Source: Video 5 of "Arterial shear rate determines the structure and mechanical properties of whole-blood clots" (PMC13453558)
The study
The authors perfuse human whole blood from healthy donors through a microfluidic channel (500 µm wide, 70 µm high) over a glass patch coated with collagen I and tissue factor. They film clotting at three initial wall shear rates (300, 1000 and 3500 per second) and later measure the stiffness of some clots. The blood is citrated, recalcified just before perfusion, and run at room temperature.

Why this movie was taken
It is the 1000 per second case of a set that adds brightfield to the fluorescence channels. Three panels, left to right: platelets (magenta, DiOC6, a dye not strictly specific to platelets); fibrin (green, from Alexa Fluor 647 fibrinogen added to the blood, so fibrinogen also carries the label); brightfield, used to see the unlabelled red blood cells. The label calls them maximum projections over 10 minutes. Confocal, 20x; stacks span 70 µm in 2 µm steps, taken every 16 s according to the methods. No clock is printed. Scale bars 200 µm.

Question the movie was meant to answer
How do the platelet, fibrin and red blood cell signals change over time and relative to one another during perfusion?

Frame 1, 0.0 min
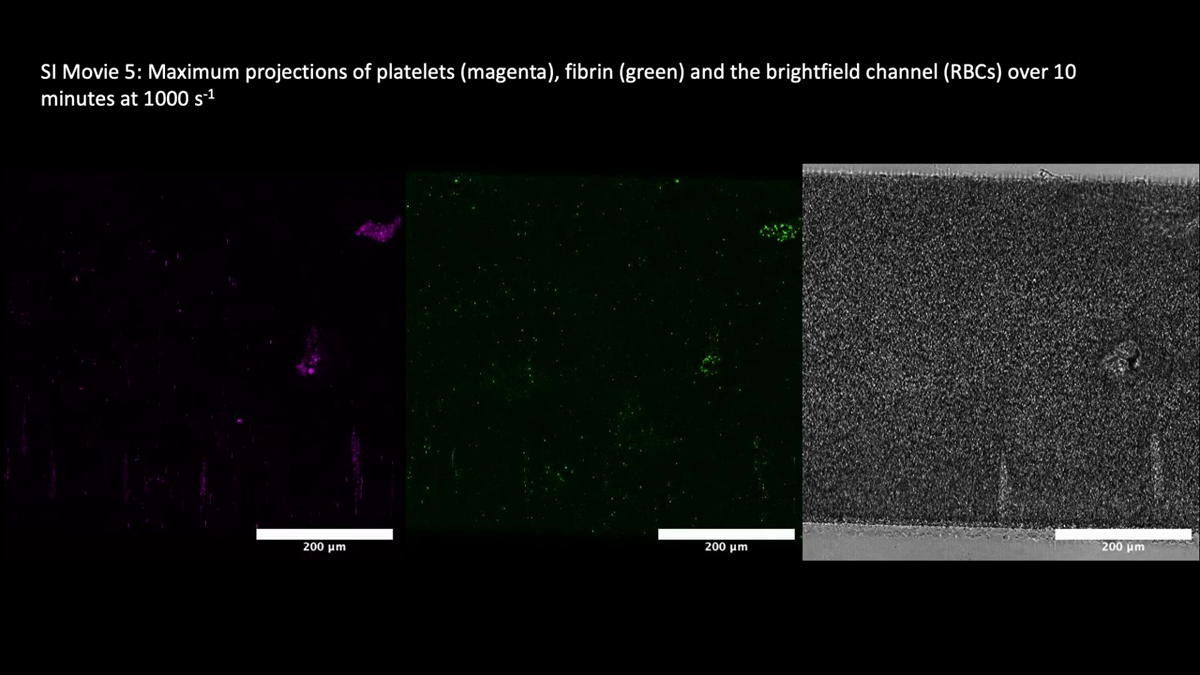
Clotting blood couples two systems here. Platelets bind the collagen patch, at this shear partly through von Willebrand factor captured from plasma; they then activate and recruit more platelets through fibrinogen bridges on αIIbβ3. Meanwhile tissue factor with factor VIIa starts the coagulation cascade, which the restored calcium permits. The resulting thrombin further activates platelets and cleaves fibrinogen into fibrin, and activated platelet membranes amplify its production. At 1000 per second, flow delivers cells and clotting factors but also dilutes thrombin and pulls on weak attachments. Red cells push platelets toward the wall and may later be trapped. The experiment asks in what order these components build up.

The system is still in its earliest phase. Red cells fill the channel as a fine, even texture between the side walls, with no sign of widespread packing or exclusion. Platelet signal is sparse: two aggregates tens of micrometres across, and faint streaks lying across the channel, some matched in brightfield. The streaks could be uneven coating, or loose material or cells smeared by motion during the scan; one view cannot tell. The fibrin(ogen) label is punctate, densest on those two aggregates, with no fibres visible. This could be fibrinogen bound to activated platelets or early fibrin; the label cannot separate them. The aggregates may have formed here or arrived preformed.

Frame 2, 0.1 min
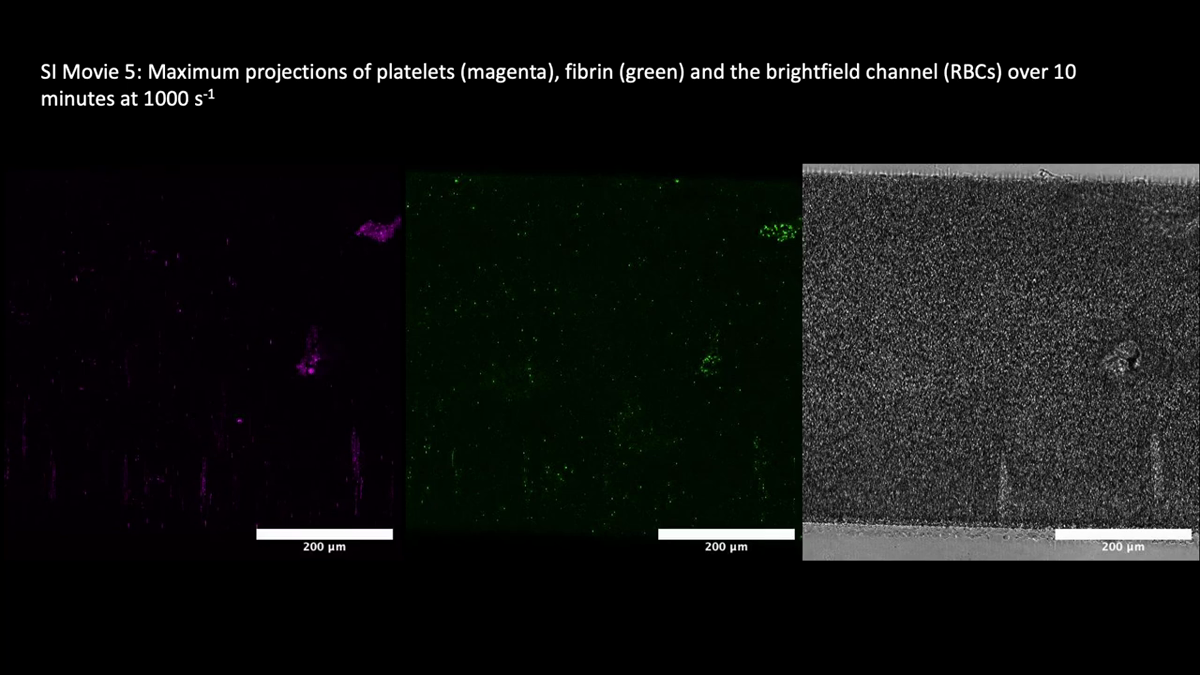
The clot has not visibly changed: the two platelet aggregates, the scattered single platelet-sized spots and the fibrin(ogen) puncta keep the same positions, outlines and brightness, and no new platelets or fibres have appeared. This says little about how firmly the platelets hold. The interval of about 4 s is shorter than the 16 s between stacks, and even the fine texture of the red cells, which should be rearranged completely by flow, looks the same. The two frames therefore probably show one and the same acquisition, so the stillness should not be read as stable adhesion or as a measured lag in thrombin production. The starting state stands: a few platelet deposits carrying fibrin(ogen) label, and freely distributed red cells.

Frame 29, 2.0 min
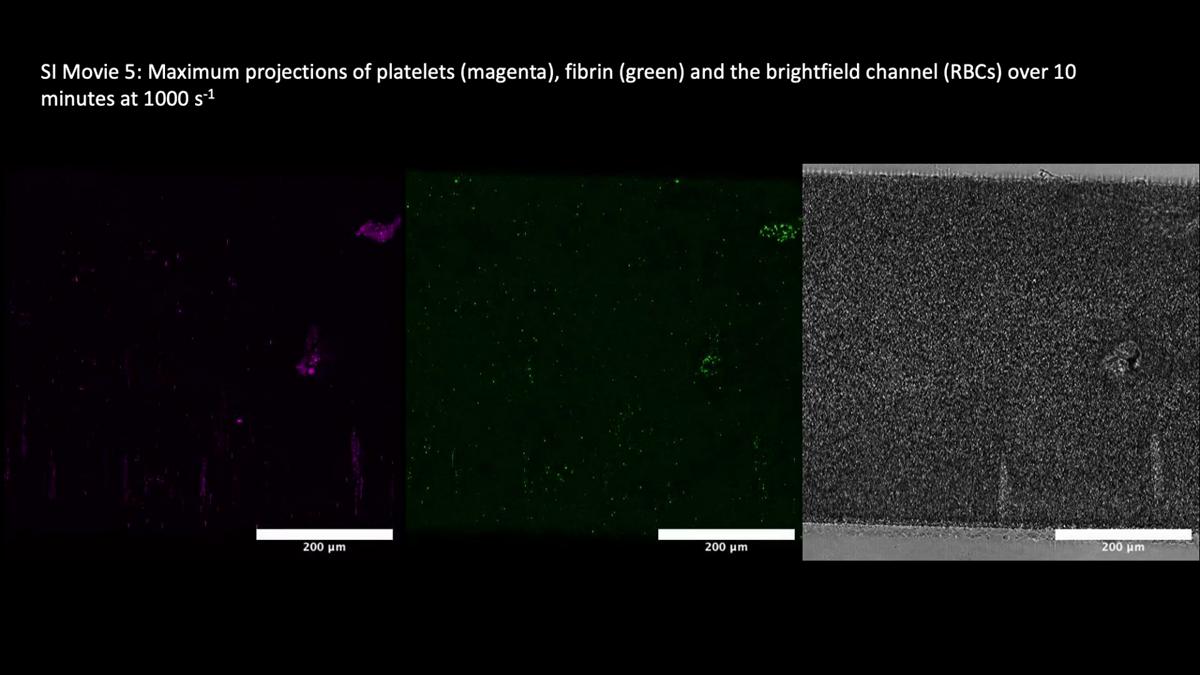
The clot has not visibly changed, and the long quiet start is not a measured lag. The red cell texture still matches the first view almost exactly, although blood flowing at this shear should have replaced every cell in the field many times. Two minutes in, the movie is therefore still showing its first acquisition. The unchanged platelet aggregates, single platelets and fibrin(ogen) puncta consequently say nothing about how firmly platelets hold, how well the patch captures them, or when thrombin begins to form.

A faint, even rise in the fibrin(ogen) background comes with a slight dimming in brightfield and no change in pattern. It is best read as a change in how the movie is rendered, not as labelled fibrinogen arriving in the plasma; the 300 per second movie steps in the same way at the same point. The biology remains where it started: a few platelet deposits carrying fibrin(ogen) label, no fibres, and evenly distributed red cells.

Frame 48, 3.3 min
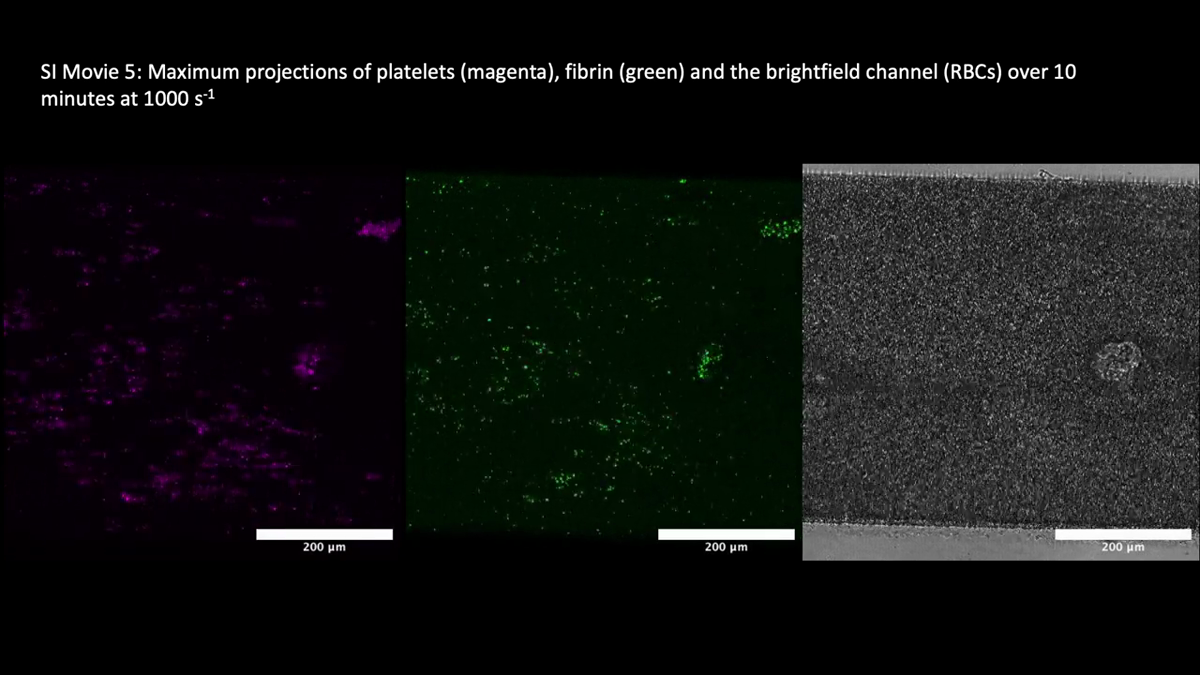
The patch is capturing platelets. At 2.4 min the red cell texture changes completely for the first time, so this is the first view in which flow can be tested, and a few new platelet deposits are already present. They multiply and brighten from 2.7 min, and platelet signal covers about 3% of the patch by 3.1 min. The deposits keep their positions between views, so platelets are arresting and recruiting others at fixed sites. Many form short rows along the channel axis, as expected if flow supplies platelets to sites beside those already attached. At this shear, von Willebrand factor probably slows platelets before collagen and αIIbβ3 hold them; in other collagen flow assays, its adsorption was proposed to explain slower onset at arterial shear (PMC3552855). The onset cannot be timed here, because a held first image precedes it.

Fibrin(ogen) puncta rise in the same regions almost together with the platelets, and the label strengthens on the central aggregate. With no fibres visible, this fits fibrinogen binding activated platelets, though early fibrin remains possible. Red cells still fill the channel without obvious trapping, and the central aggregate looks rounder and larger in brightfield.

The cross-channel streaks vanished together by 2.4 min, so they were probably displaced material or cells smeared by motion during scanning, not fixed coating.

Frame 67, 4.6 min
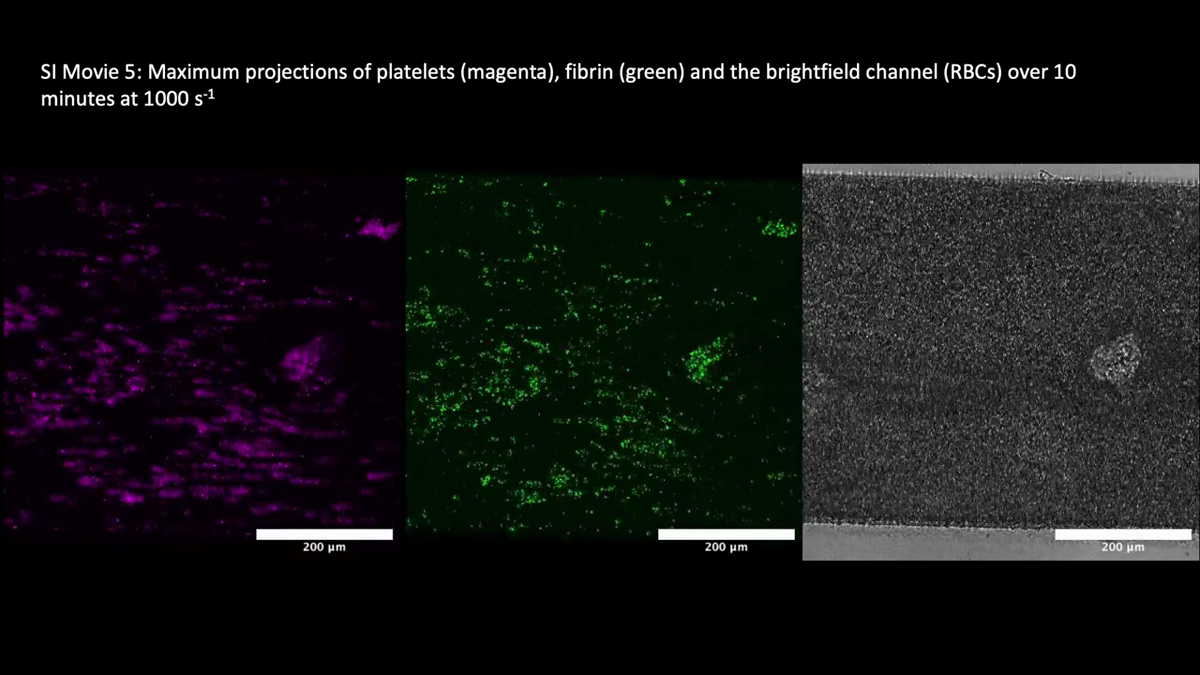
The platelet deposits have moved from scattered capture to sustained growth. From 3.3 to 4.6 min, spots seen earlier stay in place, brighten, and lengthen along the channel axis until neighbours join into short strands. New platelets are thus probably binding to those already attached, through von Willebrand factor and fibrinogen bridges, with released ADP and thromboxane activating arrivals. Growth is uneven: the central aggregate enlarges severalfold and becomes more angular in brightfield, while the one near the upper side wall grows much less, perhaps because it is less activated or lies off the most reactive surface.

Fibrin(ogen) puncta become denser and brighter within the same regions and on the central aggregate, with no clear delay behind platelets. They remain discrete while the platelet deposits become more continuous, so label is concentrating at particular sites. Thrombin could be forming fibrin there, but without resolvable fibres, platelet-bound fibrinogen remains equally possible. Red cells still fill the channel evenly, without obvious trapping, so platelets and fibrin(ogen) are building up first.

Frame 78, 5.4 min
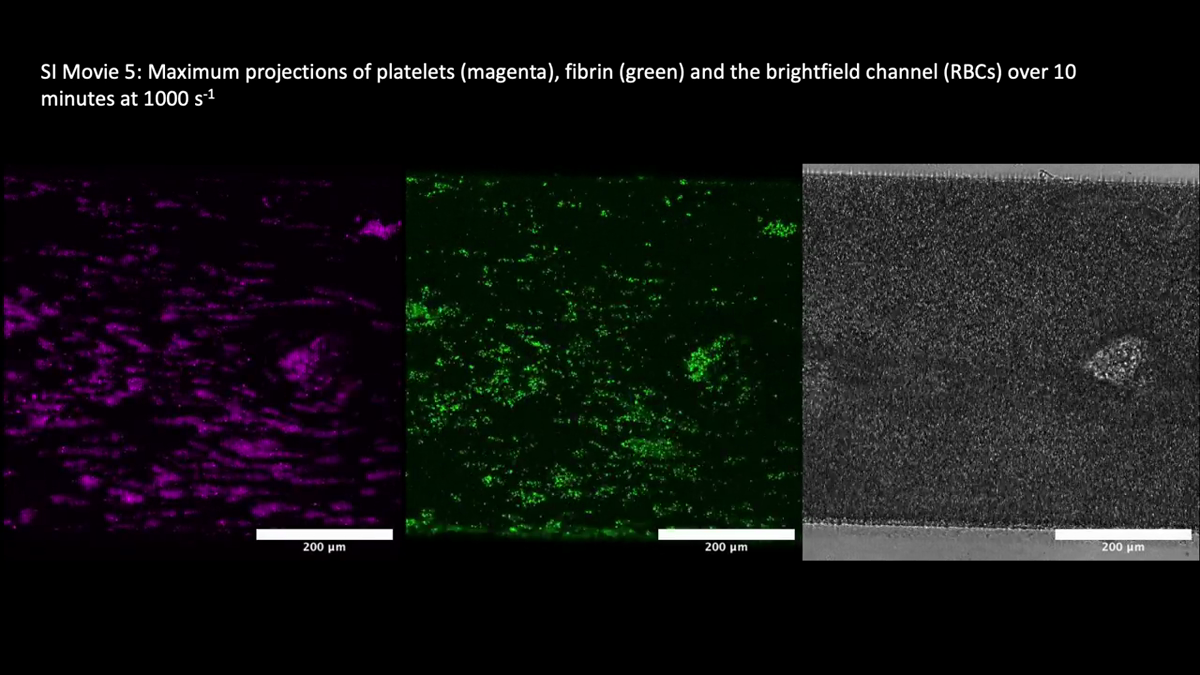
Fibrin formation has probably begun in the larger platelet deposits. From about 5.1 min, the fibrin(ogen) label fills in between puncta over two platelet-rich areas, making hazier, more continuous patches. Thrombin and fibrin monomer may be retained there, sheltered from flow. A faint band of label also appears along the lower side wall with little matching platelet signal. Fibrinogen on αIIbβ3 would not readily explain that band, whereas fibrin forming in slow flow beside the wall would. This strengthens the case for fibrin, although no fibres are resolved and trapped labelled protein remains possible.

Platelets keep extending existing strands more than founding new sites. Some strands now arch around the central aggregate, leaving a platelet-poor margin, which suggests that it protrudes enough to divert flow and platelet delivery. In brightfield it broadens and tapers toward one end along the channel axis, consistent with accretion or remodelling under flow. Red cells still fill the channel evenly, without clear trapping.

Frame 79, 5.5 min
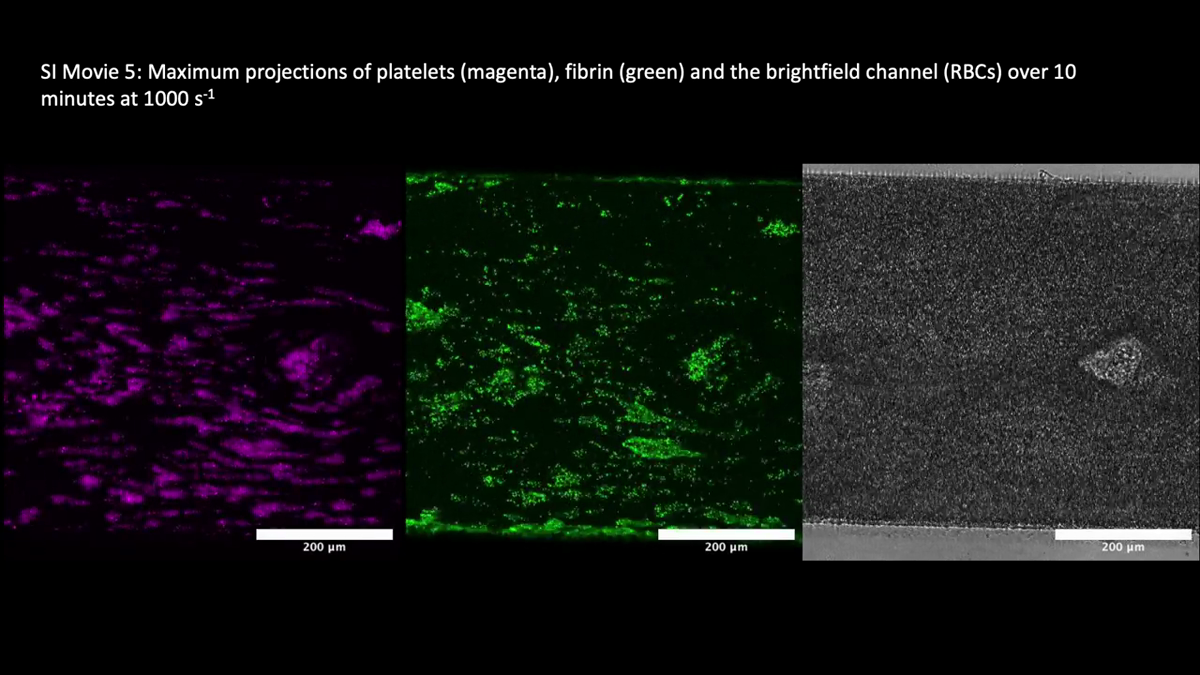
Fibrin formation is gaining on platelet growth. Within one imaging step, the fibrin(ogen) label fills in and brightens over the larger platelet deposits, nearly doubling the area it covers (about 5% to 9% of the patch), and the most intense patch extends a thin tail along the channel axis. Platelets are still accumulating too: their coverage rises from about 20% to 25%, including at the sites where label gains most. Fibrinogen bound by arriving platelets could therefore supply part of the increase, but its disproportion and the change from puncta to filled patches favour thrombin forming fibrin there. Many small deposits stay punctate, which argues against a general brightness shift and suggests that larger deposits retain thrombin and fibrin monomer better. The tail may be fibrin polymerising in the wake of its deposit.

The lower wall band strengthens and a thinner one appears along the upper wall, both with little matching platelet signal, supporting fibrin growth in slow near-wall flow. Individual fibres remain unresolved, and red cells still show no clear trapping.

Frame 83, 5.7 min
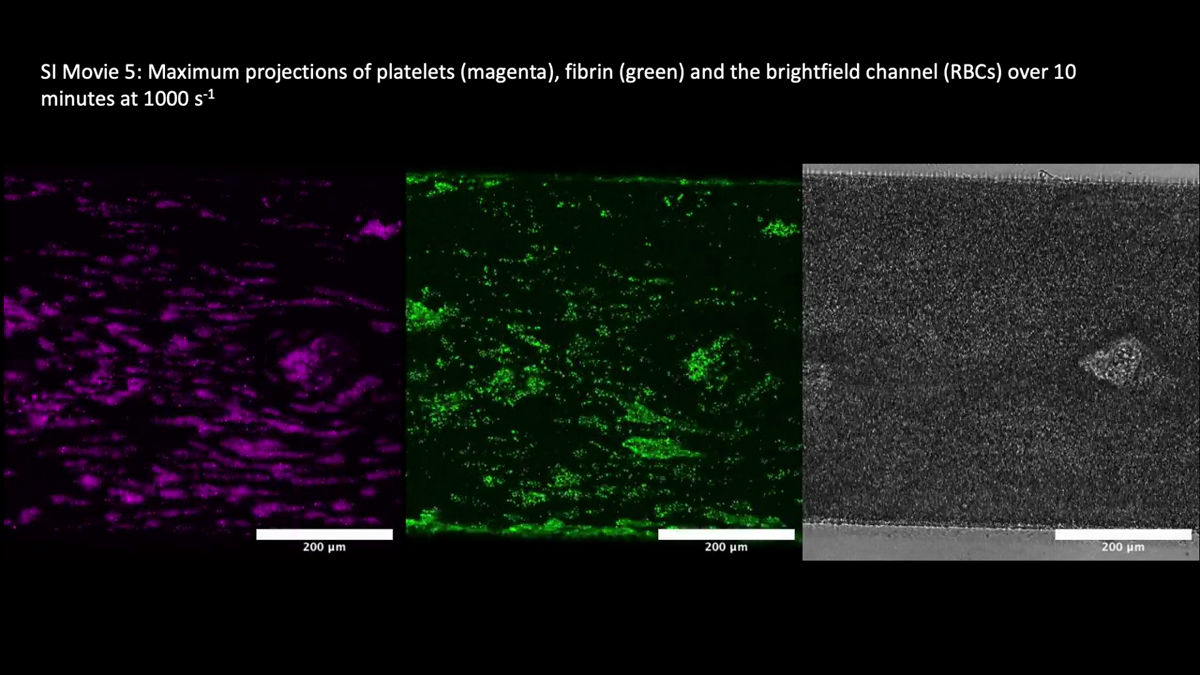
The clot shows no visible change: platelet strands, fibrin(ogen) patches, the tail and both wall bands keep the same outlines and brightness. Red cells, which flow should rearrange completely, also keep the same fine texture, so this is probably still the acquisition seen at 5.5 min, held because the interval is shorter than the 16 s between stacks. The stillness therefore does not show that fibrin growth has paused or that the deposits are resisting shear.

It also limits what the last fibrin(ogen) rise can tell us. The movie advances in steps, so a smooth rise over one stack interval would look like a jump. Self-amplifying thrombin generation, in which thrombin activates factors V and VIII and platelet membranes assemble more prothrombinase, is a reasonable guess, but gains that grow from stack to stack would be needed to support it. The standing order is platelets and fibrin(ogen) label building up first, then denser, probable fibrin on the still-growing platelet deposits, with no clear red cell trapping yet.

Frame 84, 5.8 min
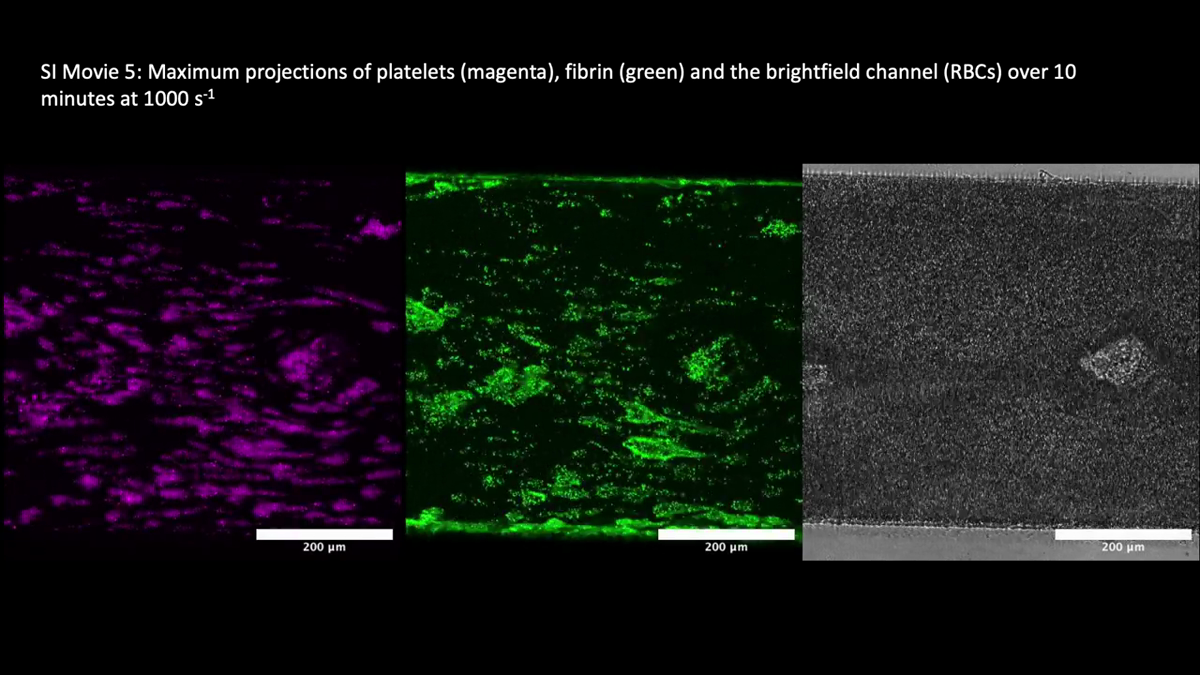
Fibrin formation is spreading from the first deposits to neighbouring ones, and its gain is larger than in the previous step. Over the last three stacks the label's increase has roughly doubled each time, as expected if thrombin is amplifying its own production, although more platelet surface to bind fibrinogen and make thrombin could also contribute. Two adjacent punctate patches on platelet-rich deposits at the level of the central aggregate have filled in and merged. Platelets are still being recruited, their coverage rising from about 25% to 31%, but label area grows proportionally faster, from about 9% to 16%, so platelet binding alone explains only part of this rise.

The most intense deposit now carries a brighter rim and a longer tail, and its neighbour has grown a tail in the same direction, probably downstream. Fibrin may be polymerising along the deposit's edges, where plasma keeps supplying fibrinogen, and extending into its sheltered wake; tightly packed platelets could also exclude label from the core. Many smaller deposits remain punctate, so filling is still local.

Both wall bands thicken and become more continuous, again with little platelet signal. Red cells have reshuffled without clear trapping.

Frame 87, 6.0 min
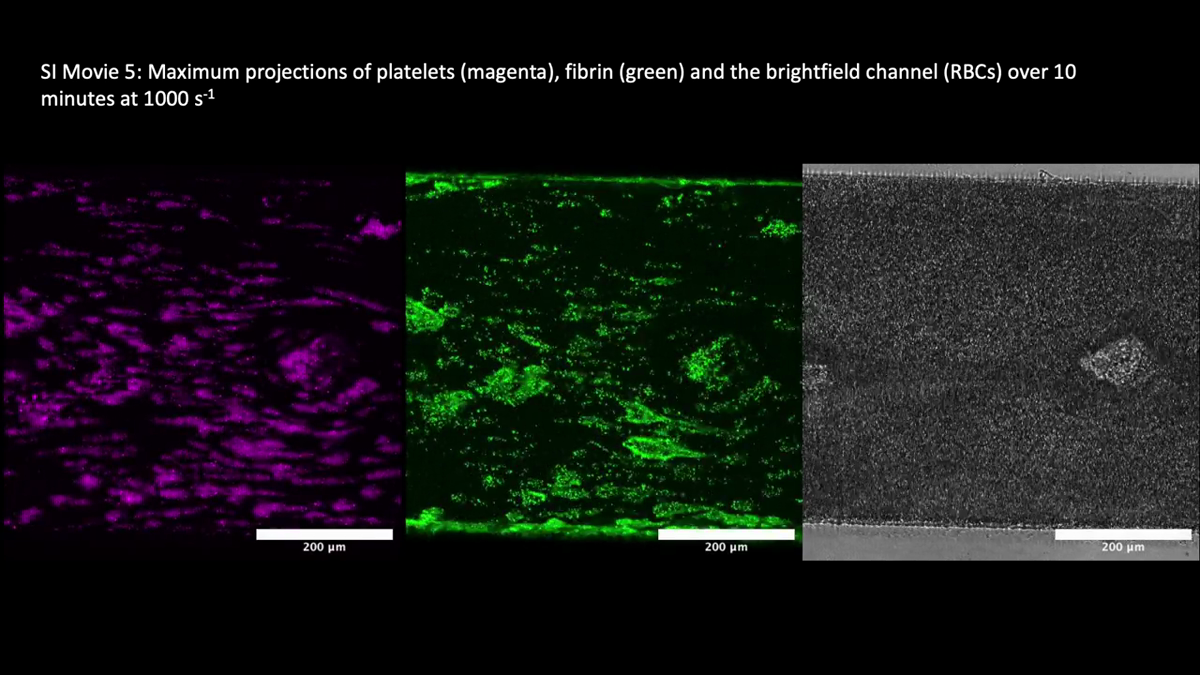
The clot does not visibly change over this interval: the platelet strands, filled fibrin(ogen) patches, both tails and the wall bands keep their outlines and brightness. The fine red cell texture also looks the same, although flow should have replaced those cells many times over. This is therefore probably the 5.8 min acquisition still being shown, and it does not tell us whether fibrin growth has slowed or how well the deposits resist shear.

The growing gains up to 5.8 min fit amplifying thrombin generation, but fibrin(ogen) label does not measure thrombin: platelet deposits were growing over the same stacks, and a fixed thrombin output per platelet would also speed fibrin formation as platelets accumulate. If thrombin is building up more widely, the many small, still punctate deposits should fill in together. For now, probable fibrin is rising proportionally faster than platelet signal, with no clear red cell trapping.

